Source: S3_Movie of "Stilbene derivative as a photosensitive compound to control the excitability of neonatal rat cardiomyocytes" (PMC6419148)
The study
The authors grow confluent layers of ventricular heart-muscle cells from newborn (1-2-day-old) Wistar rats, apply the compound c-TAB, which near-UV light switches from its trans to its cis form, and examine electrical activity in the layer and in single cells.

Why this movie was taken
It belongs to a four-movie set (S1-S4) on one layer: untreated, with 50 µM trans-c-TAB, after near-UV (365 nm) light on the right part of the layer for 1 min, and after washing. The file has no individual caption; by its order it is probably the stage after right-part UV with c-TAB still present, but the washing stage cannot be excluded. Grey levels show the calcium dye Fluo-4, brighter when calcium rises, so a passing excitation wave would appear as a moving brightening. Single panel, low-magnification view; acquisition is stated as 50 frames per second, but the file's playback timing, scale and clock are not given.

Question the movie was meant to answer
Is there any wave-like calcium activity in the layer, where, and do the left and right parts behave differently?

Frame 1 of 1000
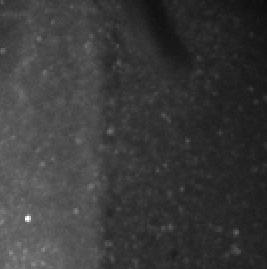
The subject is a sheet of newborn-rat ventricular muscle cells, joined by gap junctions so that they normally act as one excitable tissue. In such layers, a depolarised cell passes current to its neighbours. Their sodium channels fire, L-type calcium channels open, and the calcium entering triggers further release from the sarcoplasmic reticulum through ryanodine receptors. SERCA pumps and sodium-calcium exchange then clear it. Fluo-4 would report each passing action potential as a travelling band of brightening followed by decay.

The test is whether switching c-TAB from trans to cis with near-UV light changes excitability only where the light fell. If the cis form suppresses excitation, waves should stop or fail within the treated right part; if this is the wash stage, they should cross it.

No wavefront is evident yet, though one frame cannot separate a resting layer from one between beats. Fluo-4 signal is higher on the left, ending at a nearly straight border that ignores cell outlines. A similar step appears in the companion movies, even over different cells, so it probably belongs to the imaging and is evidence neither of bleaching by near-UV nor of lower calcium on the right. The scattered bright spots are probably rounded or dye-loaded cells, and the dark tapering shadow may be a pacing electrode.

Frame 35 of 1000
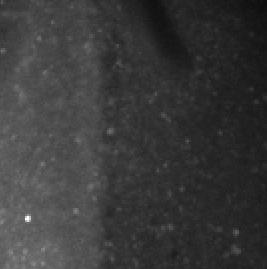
The layer shows no propagated excitation over this interval. Neither the left nor the right part produces a travelling rise in Fluo-4 signal, and the differences between moments are no larger than flicker. The left baseline stays level to within about 0.1%, so there is no sign of a transient still decaying.

If the file keeps every frame at 50 per second, this covers about 0.7 s. In comparable neonatal layers, calcium usually takes a few hundred milliseconds to be cleared by SERCA and sodium-calcium exchange, so a full-sized transient should have been caught.

The left cells are therefore probably between beats, while quiet on the right could mean rest or block by cis-c-TAB. The next excitation to reach either part should help to separate these, though lower signal on the right could hide small transients. The brightest spots stay steady, as expected of rounded or dye-loaded cells that do not cycle calcium.

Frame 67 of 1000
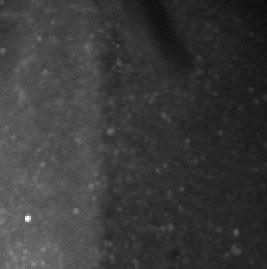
A patch of the layer fires. From about frame 49, cells in mid-layer on both sides of the brightness border raise their calcium almost together. Fluo-4 signal climbs by about 1.6% of its resting level, peaks near frame 57 and is half gone by frame 65. The patch spans about a third of the field's width and just under half its height, and its right cells follow the left ones by a few frames. It therefore spreads across the border into the right part, then stops: the surrounding cells stay at baseline, so this beat dies where it began.

At 50 frames per second the transient is about 0.3 s wide at half height, a usual length for sarcoplasmic-reticulum release and reuptake. The rise is so small that it is hidden in the raw frames, which fits a high steady background, weak calcium release, or both.

A few cells beside the tip of the shadow brighten at nearly the same moment, as they would if it is a pacing electrode. Why excitation does not leave the patch is a guess. In general a small source can fail when too few firing cells must charge too many resting neighbours (source-sink mismatch, PMC3817246), and a drug that weakens sodium or calcium current would make that likelier.

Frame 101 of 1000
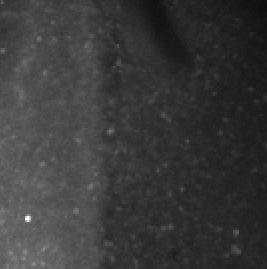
The patch has returned to rest and the layer is between beats. After the last of its calcium is cleared in the first frames of this interval, Fluo-4 signal in the patch lies flat at baseline, and no new front starts in the left part, at the border or on the right.

At 50 frames per second this pause covers about 0.7 s. The fall in signal was quick and complete, so SERCA and sodium-calcium exchange appear to keep up. The cells have had time to clear calcium, but whether their sodium channels have recovered enough to fire again cannot be read from calcium alone.

No twitch is visible, since bright cells hold their positions, though small contractions would be hard to see at this scale. A drug that uncouples contraction from calcium could also be present; I do not know.

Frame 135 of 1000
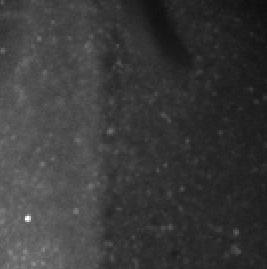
The patch misses a stimulus. Near frame 123 the few cells beside the shadow's tip brighten again, about 68 frames (1.4 s at 50 frames per second) after their first pulse, but the patch that fired with them before stays at baseline. No front appears anywhere else in the layer.

The cells at the tip pulse in the untreated-position movie (S1) at the same interval, so they are probably following a pacing electrode. On that reading the electrode has now delivered two pulses and the patch has answered only the first. The patch's calcium was long cleared, so its silence points to excitability rather than to slow calcium removal: sodium channels still recovering, or current too weak to reach threshold.

The related compound azoTAB, in its trans form, cut sodium and calcium currents by about 60% in such cells (PMC4807758). A similar action by c-TAB would explain a missed pulse, but the movie does not identify the isomer or the channel.

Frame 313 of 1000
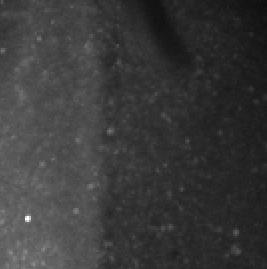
The patch fires a second time, and now excitation escapes from it. Calcium rises in the patch from about frame 185, again on both sides of the border. About 15 frames later (0.3 s at 50 frames per second) the front leaves through the patch's upper side and fills the upper left of the layer. It reaches the cells along the left edge and turns down them before fading near frame 220. This is true propagation: patch, upper left and middle left light up in order, each by about 1-1.6%.

The patch's two beats are 136 frames apart, twice the interval of the cells beside the shadow's tip. Those pulse with this beat, near frame 191, and again near 259, when the patch stays silent. The patch therefore still answers every second pulse, a 2:1 response.

The lower left and the right beyond the patch do not join. On the right the front stops inside the darker part, not at the brightness border. The exit on this beat but not on the first suggests conduction close to failing, where small differences in recovery or source strength decide whether neighbours reach threshold.

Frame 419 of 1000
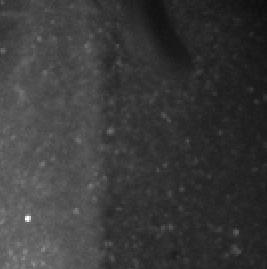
The patch fires a third time, on schedule, but excitation spreads differently. From about frame 321, calcium rises in the patch while cells near the left edge, at the level of the patch's upper half, brighten at almost the same moment. By frame 329 the two areas have merged, and the signal fades through the middle left by about frame 350. The upper left, which fired on the previous beat, stays at baseline, as do the lower left and the right beyond the patch.

The near-simultaneous start suggests that the left-edge cells were excited by the same stimulus, or by a wave entering from outside the view, rather than by the patch. The path of conduction thus changes from beat to beat, as expected of tissue near the limit of excitability and not of a fixed anatomical barrier alone.

The interval is again 136 frames, about 2.7 s at 50 frames per second. The cells beside the shadow's tip pulse near frames 325 and 395, and the patch answers only the first, so its 2:1 response continues.

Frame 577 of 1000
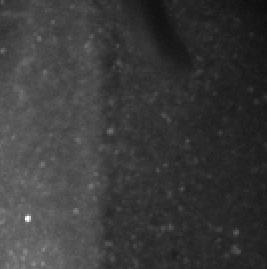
The patch fires a fourth time and its excitation again escapes into the upper left. Calcium rises in the patch from about frame 457, on both sides of the border. The front leaves through the patch's upper side and crosses the upper left between about frames 472 and 490. This time the cells along the middle of the left edge do not follow, so the wave is smaller than the second one.

The delay from patch to upper left is about 15 frames (0.3 s at 50 frames per second), as it was two beats earlier. That repeat supports one weak exit on the upper side, where the front lingers before it recruits the cells beyond. A pause of this kind is expected where a small source must charge a larger area, although local scarcity of muscle cells or of gap junctions would do the same.

The cells beside the shadow's tip pulse with this beat, near frame 463, and again near 535 without any answer from the patch. The right beyond the patch and the lower left remain at baseline.

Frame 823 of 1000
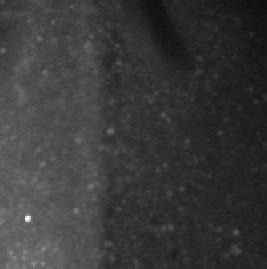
The patch fires twice more, and only the first beat gets out. At about frame 593 it fires, and by frame 608 the front has left through the upper side. The front crosses the upper left and then turns down the left edge, where a last group of cells is still bright near frame 630. At about frame 729 the patch fires again with nearly the same calcium rise, but this beat stays inside it and is gone by about frame 755.

Equal release with different outcomes places the failure at the patch's edge, in conduction, and not in calcium release within the patch. Escape and failure do not strictly alternate across the beats so far, which fits marginal excitability better than a simple alternans.

The beats remain 136 frames apart. The cells beside the shadow's tip pulse near frames 597, 667, 735 and 803, and the patch answers the first and third. Those cells lie in the right part and rise at each pulse, so the right is not wholly silent. Between them and the patch I can see no front, so the patch may be excited directly by the electrode's field or along a path too faint to resolve.

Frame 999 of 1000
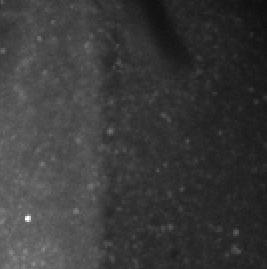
The patch fires a seventh and last time, and excitation once more escapes into the upper left. Calcium rises in the patch from about frame 865, the front leaves through its upper side by about frame 880, and the upper left is bright until about frame 897. The cells along the middle of the left edge stay quiet. The cells beside the shadow's tip pulse with this beat, near frame 869, and again near 937, when the patch does not answer. The rest of the interval is a level baseline.

Over the movie, about 20 s at 50 frames per second, the tip cells give 14 pulses and the patch seven beats: a steady 2:1 response. Four beats enter the upper left, one involves only the middle left, and two stay in the patch. The lower left never fires.

Left and right therefore do differ in activity, but the division is not the brightness border. Propagated waves travel only on the left and in a strip just across the border, while the right beyond the patch shows only the tip cells. Block by cis-c-TAB there is possible, but weak signal could hide small transients, and the silent lower left shows that failure is not confined to the right.

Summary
In a connected heart-muscle layer, gap-junction current should bring each cell to threshold, and calcium entry then triggers sarcoplasmic-reticulum release that Fluo-4 reports. Here the layer is active but mostly fails to conduct. A patch in mid-layer, spanning the brightness border, fires seven times, starting near frames 49, 185, 321, 457, 593, 729 and 865. The beats are 136 frames apart, about 2.7 s if all frames were kept at 50 per second. Each raises Fluo-4 signal by only about 1.6% and lasts about 0.3 s at half height, so it is hidden in the raw frames. Four beats (185, 457, 593, 865) leave through the patch's upper side about 0.3 s later and cross the upper left. One (321) involves the middle left instead, and two (49, 729) stay in the patch. A few cells beside the tip of the shadow, probably a pacing electrode, pulse every 68 frames, so the patch answers every second pulse. The kymograph line at the left edge is flat because it lies in the lower left, the part that never fires.

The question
Yes: there is wave-like calcium activity, starting in the mid-layer patch and spreading at times through the upper and middle left. The parts behave differently, but not along the brightness border. Waves cross that border within the patch and stop a short way into the right part. Beyond it the right shows only the cells at the shadow's tip, with no other rise locked to the patch's beats. That negative is moderate: even in Movie S1, which shows the same cells and is untreated by its order, transients on the far right are several times weaker than on the left. The lower left, which fires in S1 with rises of about 3%, is silent here, which is stronger evidence of suppression. Left-sided failure means the block is not limited to the part presumably lit. The weak, patchy response fits c-TAB still acting better than full recovery after washing, but the movie does not settle its stage or which isomer acts.

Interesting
First, the patch follows pacing 2:1, and the same tip cells keep the 68-frame rhythm in S1. Calcium in the patch is cleared long before each missed pulse, so slow recovery of excitability, or current near threshold, is the likelier cause. In such cells the related trans-azoTAB cuts sodium and calcium currents by about 60% (PMC4807758). Confidence in the 2:1 ratio is high, in its cause low; varying the pacing rate and strength under voltage dye would test it.

Second, excitation escapes the patch on some beats and not others, although calcium release inside it hardly differs. This points to conduction near failure at the patch's edge, as in source-sink mismatch (PMC3817246). Why the patch is spared is unknown: local loss of the active isomer where light fell, or more or better coupled muscle cells, are both guesses. Mapping the near-UV spot and staining connexin-43 and troponin would separate them.

Third, the straight Fluo-4 step is probably not biological. It is already present in S1, and it lies at the same place in S2 over different cells, so neither near-UV bleaching nor lower resting calcium is needed. It should not be used to mark where the near-UV fell. A uniform fluorescent slide would confirm this.

